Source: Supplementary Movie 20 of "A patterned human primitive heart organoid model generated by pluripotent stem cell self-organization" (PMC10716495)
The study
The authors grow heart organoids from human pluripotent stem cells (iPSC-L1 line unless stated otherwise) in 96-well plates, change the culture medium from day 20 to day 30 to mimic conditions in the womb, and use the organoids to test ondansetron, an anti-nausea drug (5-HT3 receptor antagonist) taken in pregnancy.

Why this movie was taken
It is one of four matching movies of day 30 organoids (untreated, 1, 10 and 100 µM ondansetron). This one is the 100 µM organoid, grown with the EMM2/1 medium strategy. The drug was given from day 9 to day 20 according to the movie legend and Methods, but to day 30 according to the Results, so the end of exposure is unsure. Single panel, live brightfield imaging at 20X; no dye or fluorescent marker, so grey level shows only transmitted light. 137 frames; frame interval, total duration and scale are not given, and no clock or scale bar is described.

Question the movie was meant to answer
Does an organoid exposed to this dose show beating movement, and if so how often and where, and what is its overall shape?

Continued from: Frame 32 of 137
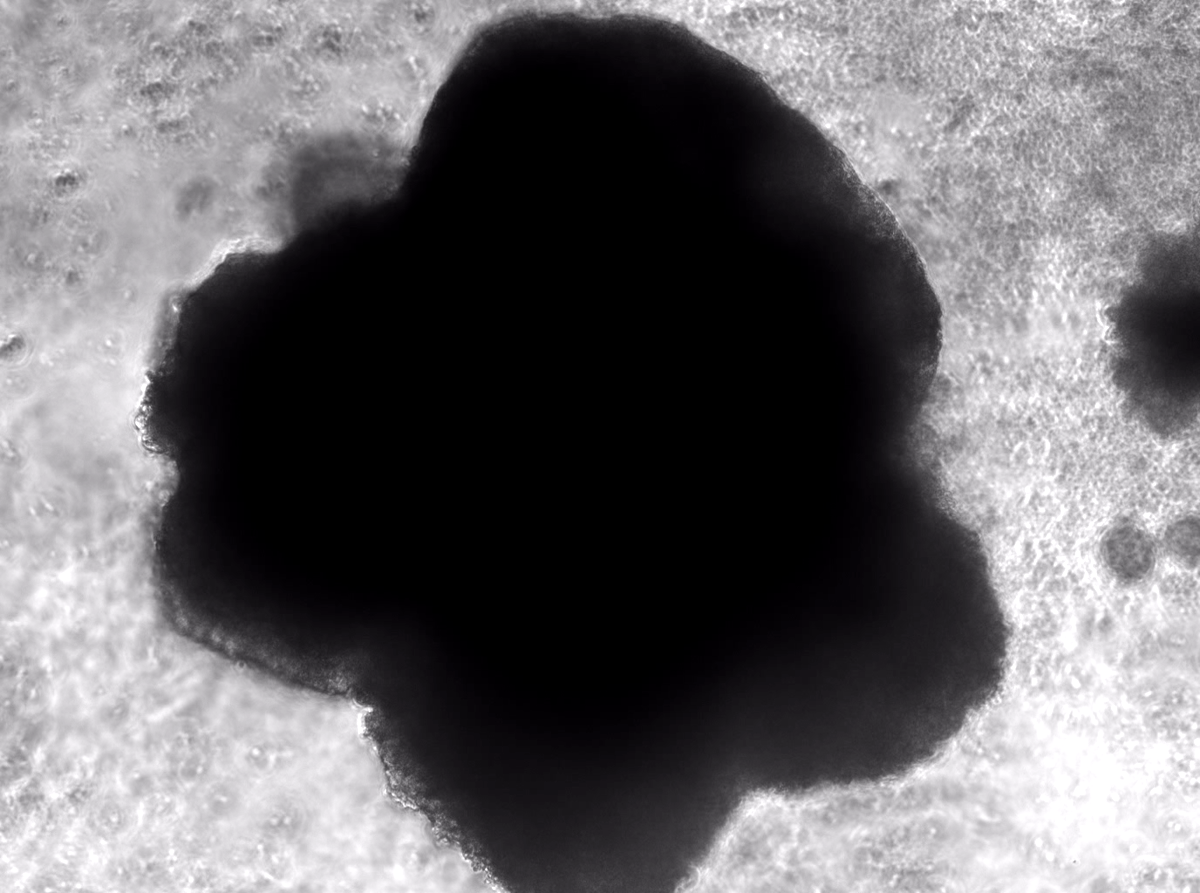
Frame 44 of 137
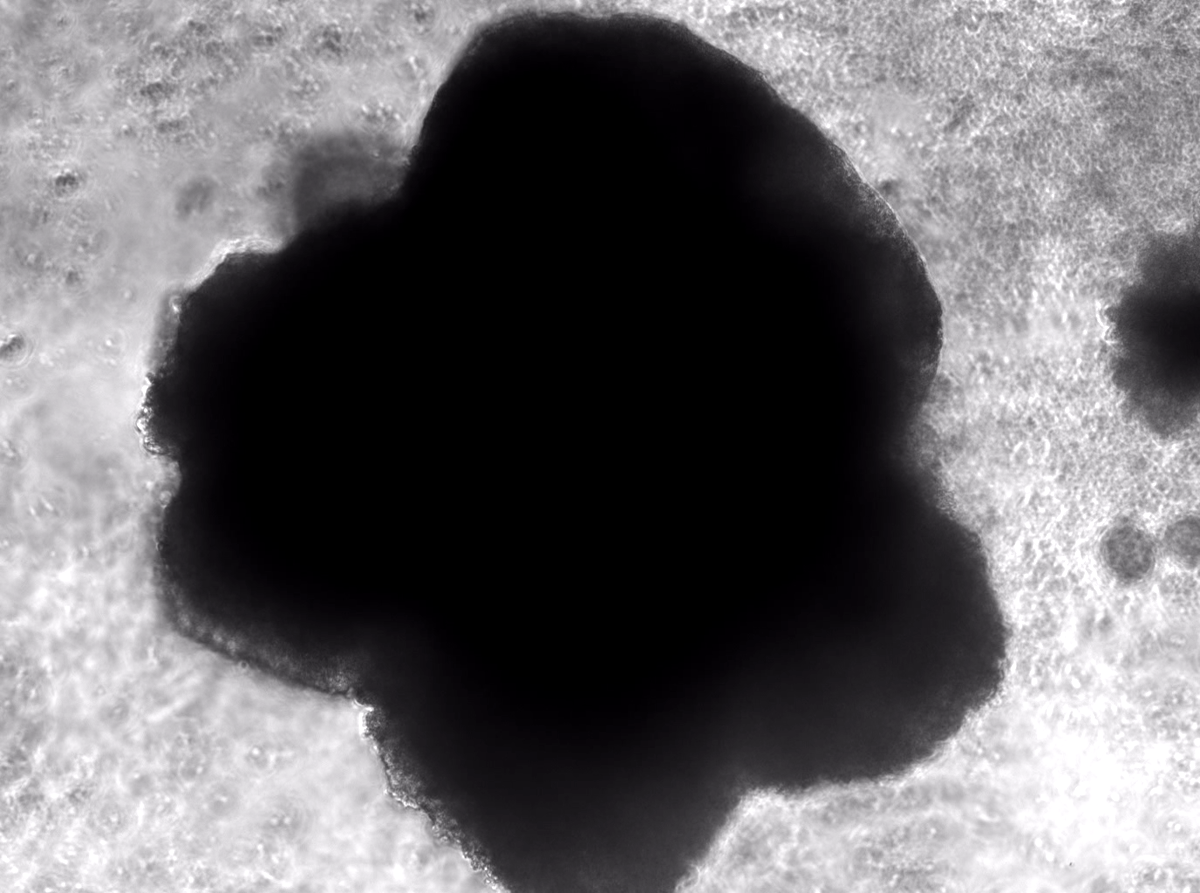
The organoid contracts again at the end of this interval. It rests until frame 42, begins to move at frame 43 and reaches full excursion at frame 44, where the studded flank and the paler tissue in the cleft are drawn in by about a quarter of a percent of the organoid's width and the smooth lobe is pushed outward. The movement has the same form as the opening one, about 42 frames later, so the organoid is beating repeatedly along a consistent path.

The translucent lobe on the aggregate side has covered over half of its travel at frame 43, when the other flanks have covered about a third. Activation may therefore begin near that lobe and spread through gap junctions, although a thinner lobe could simply yield sooner to the same pull. The organoid narrows in one direction and widens slightly in the other, so force from deep muscle is probably shifting an almost incompressible mass. The separate aggregate does not move with it.

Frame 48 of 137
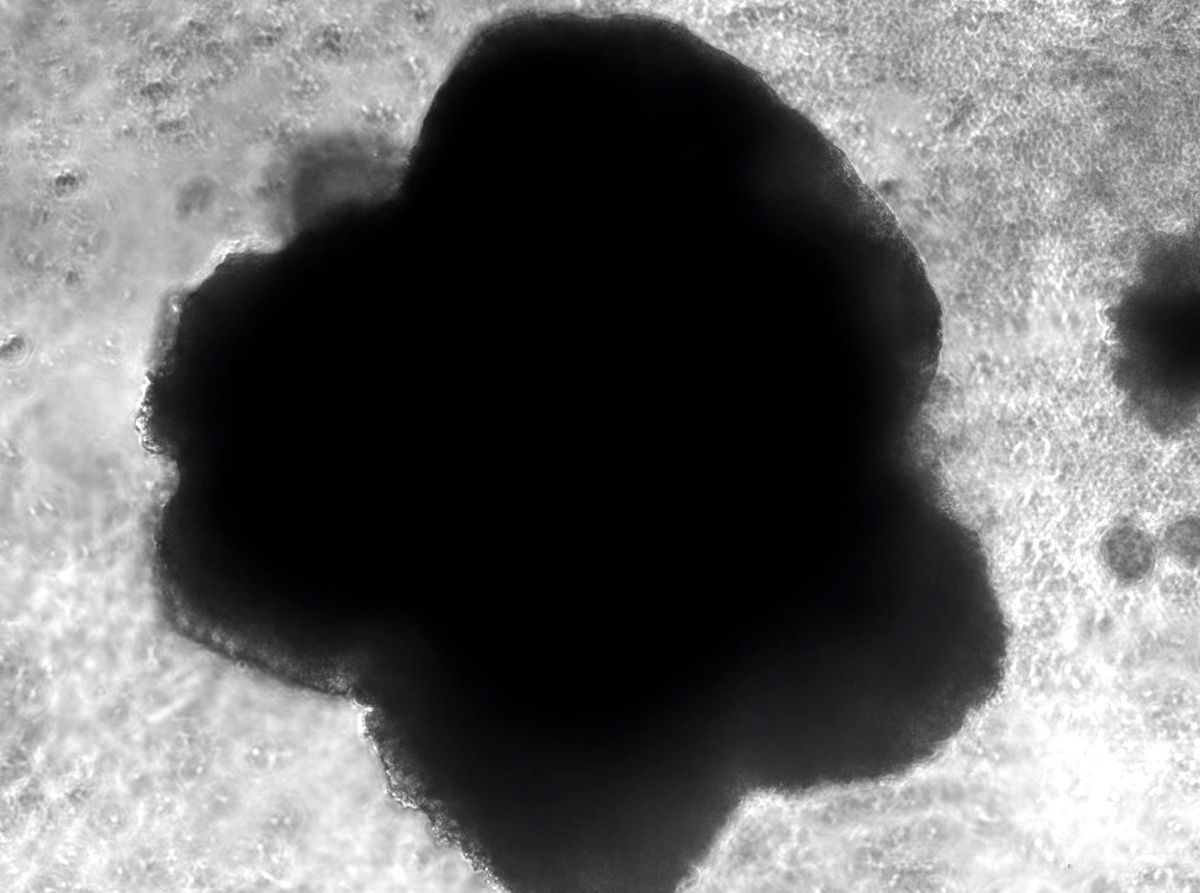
The organoid relaxes across these five frames from the contraction that peaked at frame 44. The refractile cells on the studded flank, the translucent strip beside them and the paler tissue in the cleft move steadily back outward, and the smooth lobe settles back the other way. By frame 48 roughly two thirds of the excursion has been recovered. The muscle is probably clearing calcium from the cytosol while the stretched tissue around it springs back.

The recoil slows as it proceeds, and it is uneven. The translucent lobe on the aggregate side is nearly back by frame 46, while the studded flanks are still displaced, so the region that moved first also lets go first. This order fits activation passing from that lobe across the organoid, although differences in stiffness and thickness could contribute. Relaxation takes longer than the one or two frames of shortening, as is usual for cardiac muscle.

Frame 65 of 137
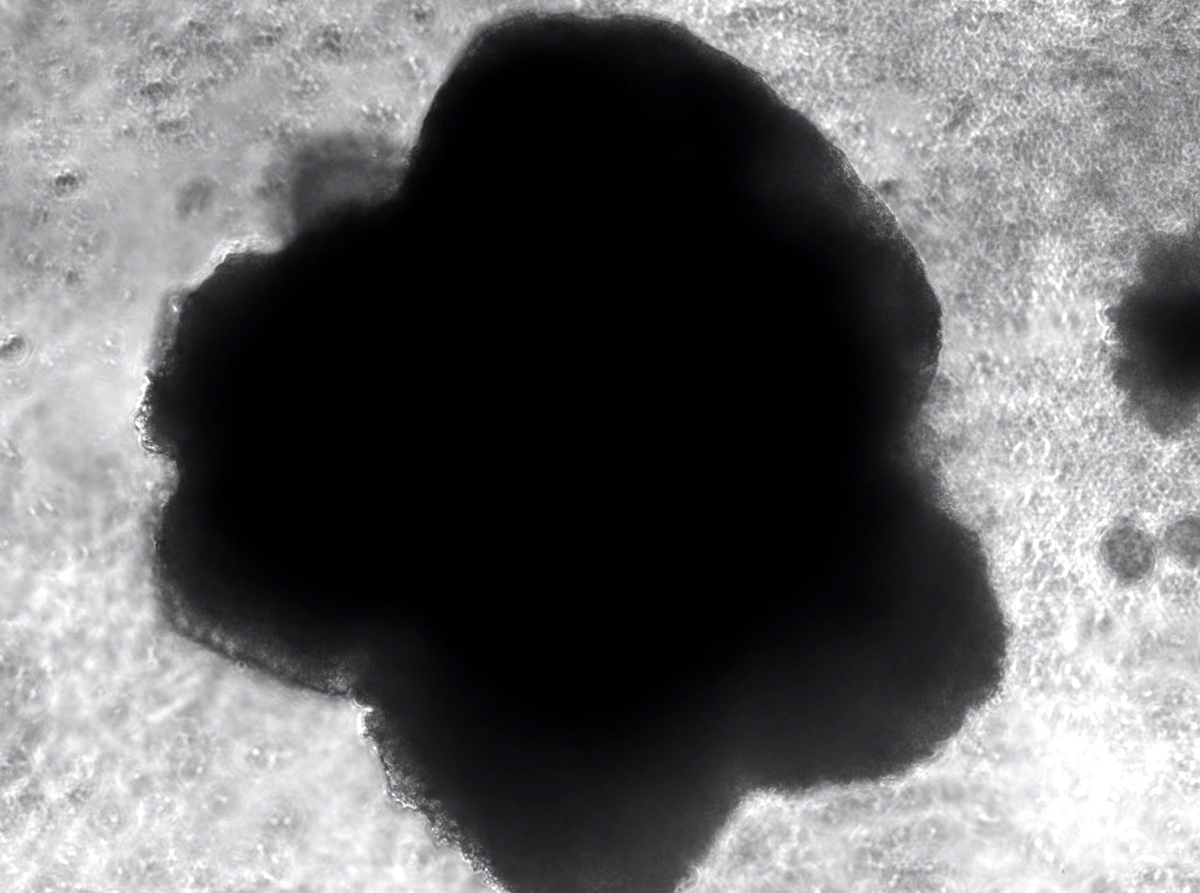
The organoid completes its relaxation and returns to diastole. The studded margin, the translucent rim and the smooth lobe keep creeping back toward rest after frame 48, more and more slowly, and by about frame 60 they lie where they were before the last contraction. From there to frame 65 nothing pulls on the margin.

The slow final part of the recoil probably reflects the tissue as much as the muscle: once cross-bridge force has decayed, a thick, viscous mass continues to settle by itself. Slow removal of the last calcium would look similar. The exact return to the same resting outline shows that the beat leaves no lasting deformation and that no muscle is staying contracted. The organoid is again waiting on its pacemaker cells, and the pause already exceeds the main part of the contraction.

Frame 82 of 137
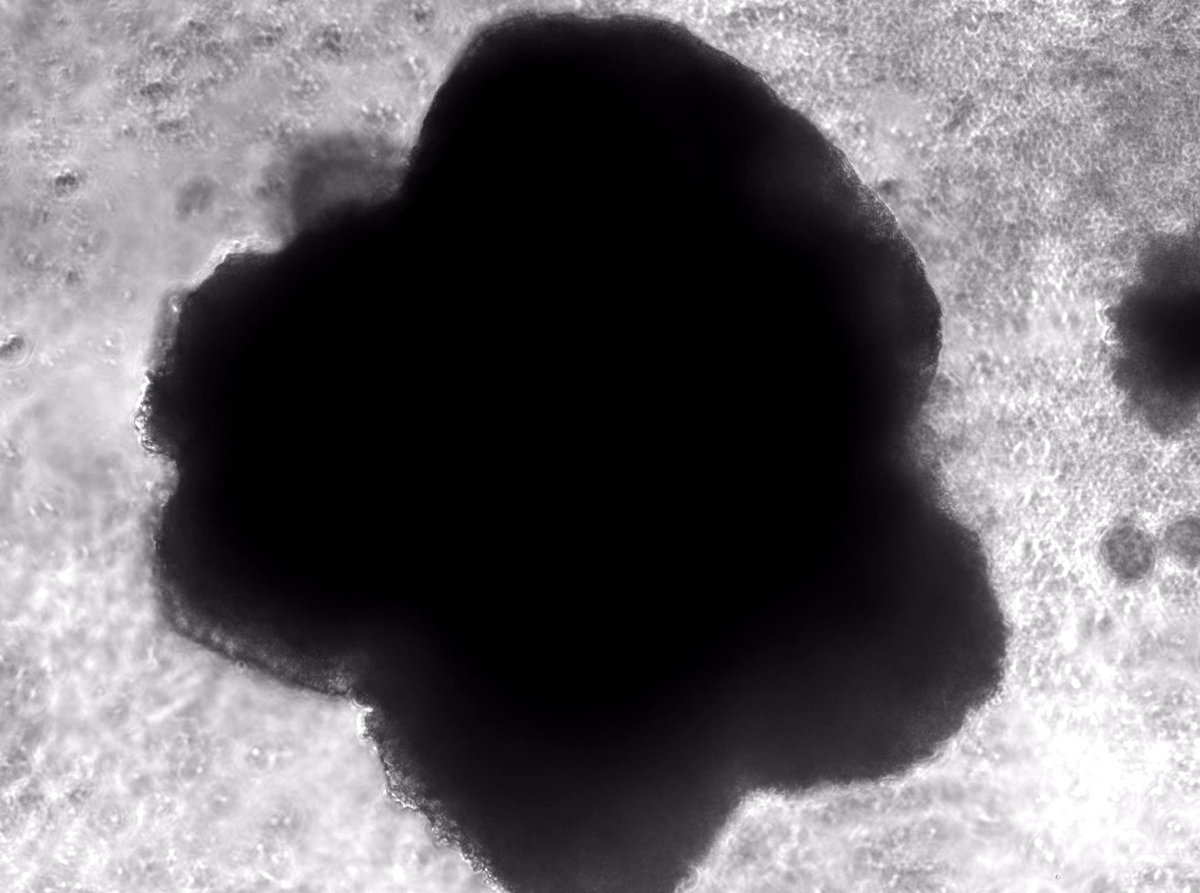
The organoid stays in diastole from frame 65 to frame 82: its lobes, the cleft and the translucent surface tissue hold their resting positions in every frame. The muscle that beat at frame 44 is relaxed, and no part of the margin fires on its own during the pause.

The separate aggregate does twitch. Its margin shifts from about frame 71, peaks at about frame 72 and is mostly back by frame 75, in the same direction as its movement around frame 8, while the material around it stays fixed. A repeated movement with quick onset and recoil makes it very likely that the aggregate contains beating muscle. Its interval, about 65 frames, is longer than the organoid's last interval of about 42, and the two never move together. The aggregate therefore keeps its own pacemaker and is not coupled to the organoid, so cardiac tissue that shares this well can still run at a different rate.

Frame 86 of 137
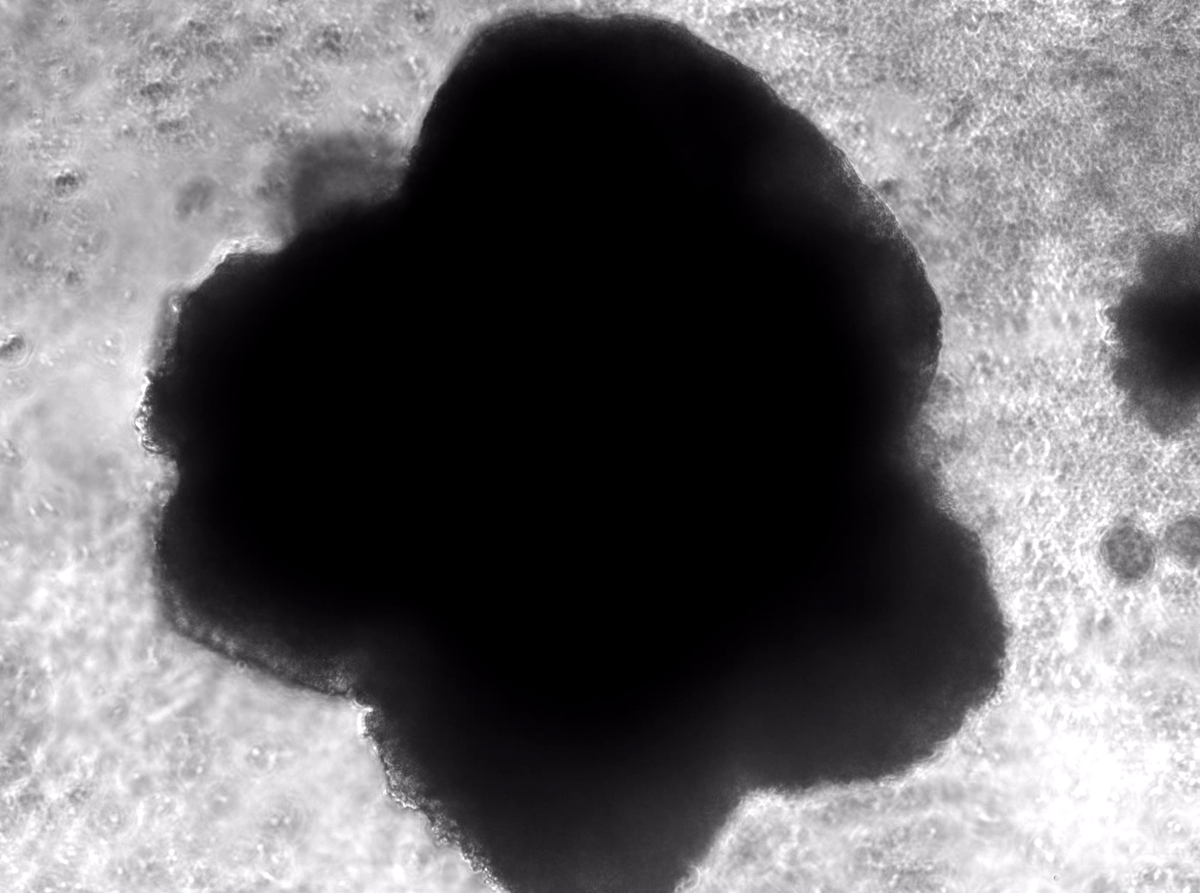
The organoid ends its pause in these five frames. It rests through frame 85, and at frame 86 the margin begins to move: the translucent lobe on the aggregate side has already covered nearly half of a normal excursion, while the studded flank, the cleft tissue and the smooth lobe have only just started.

A pacemaker focus has therefore fired and contraction is starting, about 43 frames after the previous onset. The translucent lobe also led at the last beat, which strengthens the case that activation begins in or near it and then spreads through coupled muscle to the rest of the organoid. The lead is less than one frame, and movement shows where force first deforms the edge rather than where the membrane first depolarizes, so the site remains an inference. The neighbouring aggregate stays still.

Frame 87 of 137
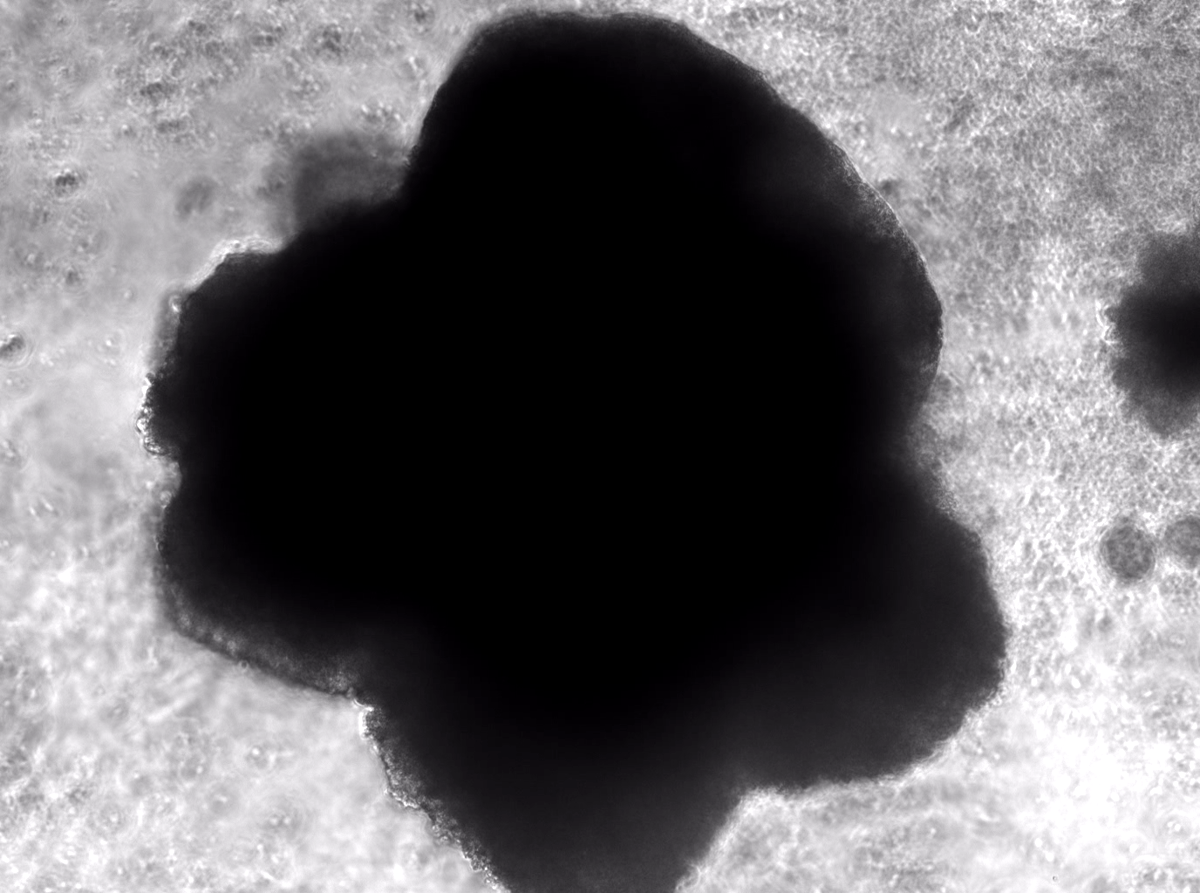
The organoid contracts fully within this single frame step. The studded flank with its shallow indentation and the paler tissue in the cleft are drawn inward together, the lobe running out of view is pulled toward the body, and the smooth lobe is pushed outward. The margin reaches the same excursion, about a quarter of a percent of the organoid's width, as at frame 44.

The movement involves most of the margin, so this is an organoid-wide beat and not the twitch of a local patch. Coupled muscle is firing nearly together, probably through gap junctions. The interval from the previous peak is 43 frames, against about 42 before it, so the rhythm is slow relative to the contraction but regular. A steady interval and a constant excursion argue against erratic firing or failing conduction in this stretch. The separate aggregate does not move, which again shows that it is not driven by the organoid.

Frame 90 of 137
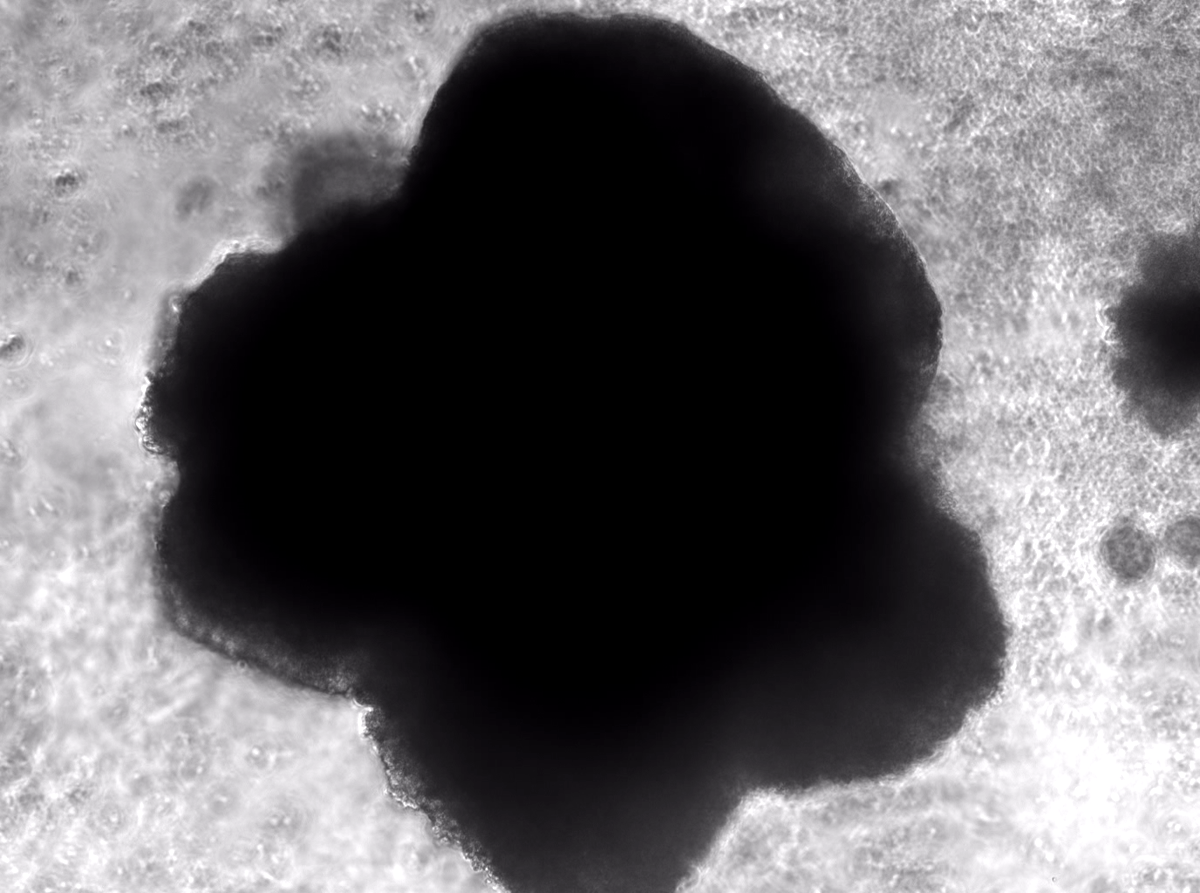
The organoid relaxes across these three frame steps, so the contraction at frame 87 is confirmed by its recoil. The studded flanks, the cleft tissue and the smooth lobe all move back toward rest, and by frame 90 about half of the excursion has been recovered. The translucent lobe on the aggregate side, which moved first, is already almost back.

The decline matches that after frame 44, so calcium removal and cross-bridge release are proceeding at much the same pace from beat to beat. The recoil also lacks any second pull. Afterdepolarizations, which delayed repolarization can provoke and which have been recorded together with aftercontractions in stem-cell-derived cardiac clusters under a hERG blocker (PMC3396384), would probably show as an extra twitch during relaxation. None is seen here, though small ones could go undetected in movement this slight.

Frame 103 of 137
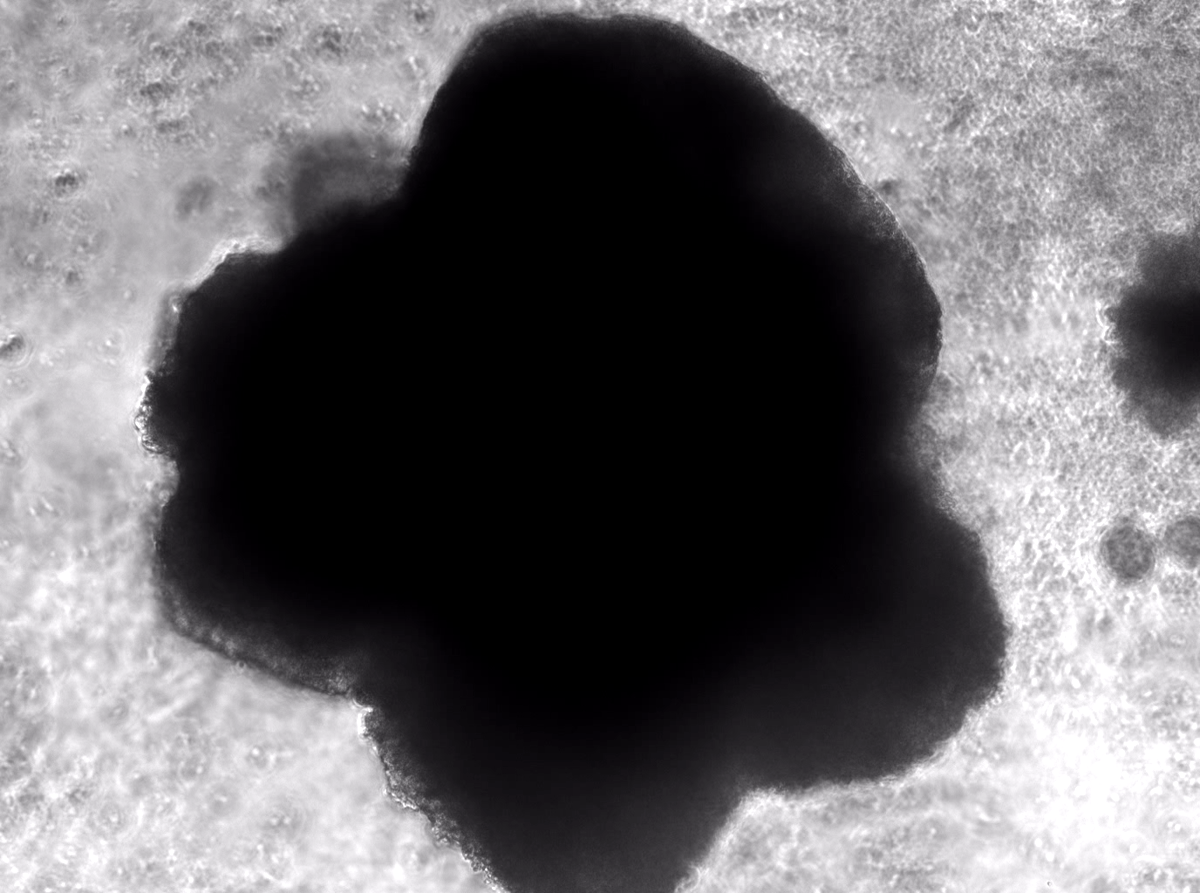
The organoid finishes relaxing and settles into another pause. The studded margin, the cleft tissue and the smooth lobe creep back after frame 90 and are essentially at rest by about frame 100; through frame 103 no new contraction appears. The slight brightening of thinner tissue comes without displacement, so it is not a sign of contraction.

The beats so far bear on how far hERG could be blocked. In other stem-cell-derived cardiac clusters, a strong hERG blocker depolarized more than half of the preparations until they became inexcitable (PMC3396384). This organoid still fires and recovers between beats, so it is not in that state at day 30. Milder block, an earlier effect on development, or washout of the drug all remain compatible with what is seen, because the end of exposure is unsure.

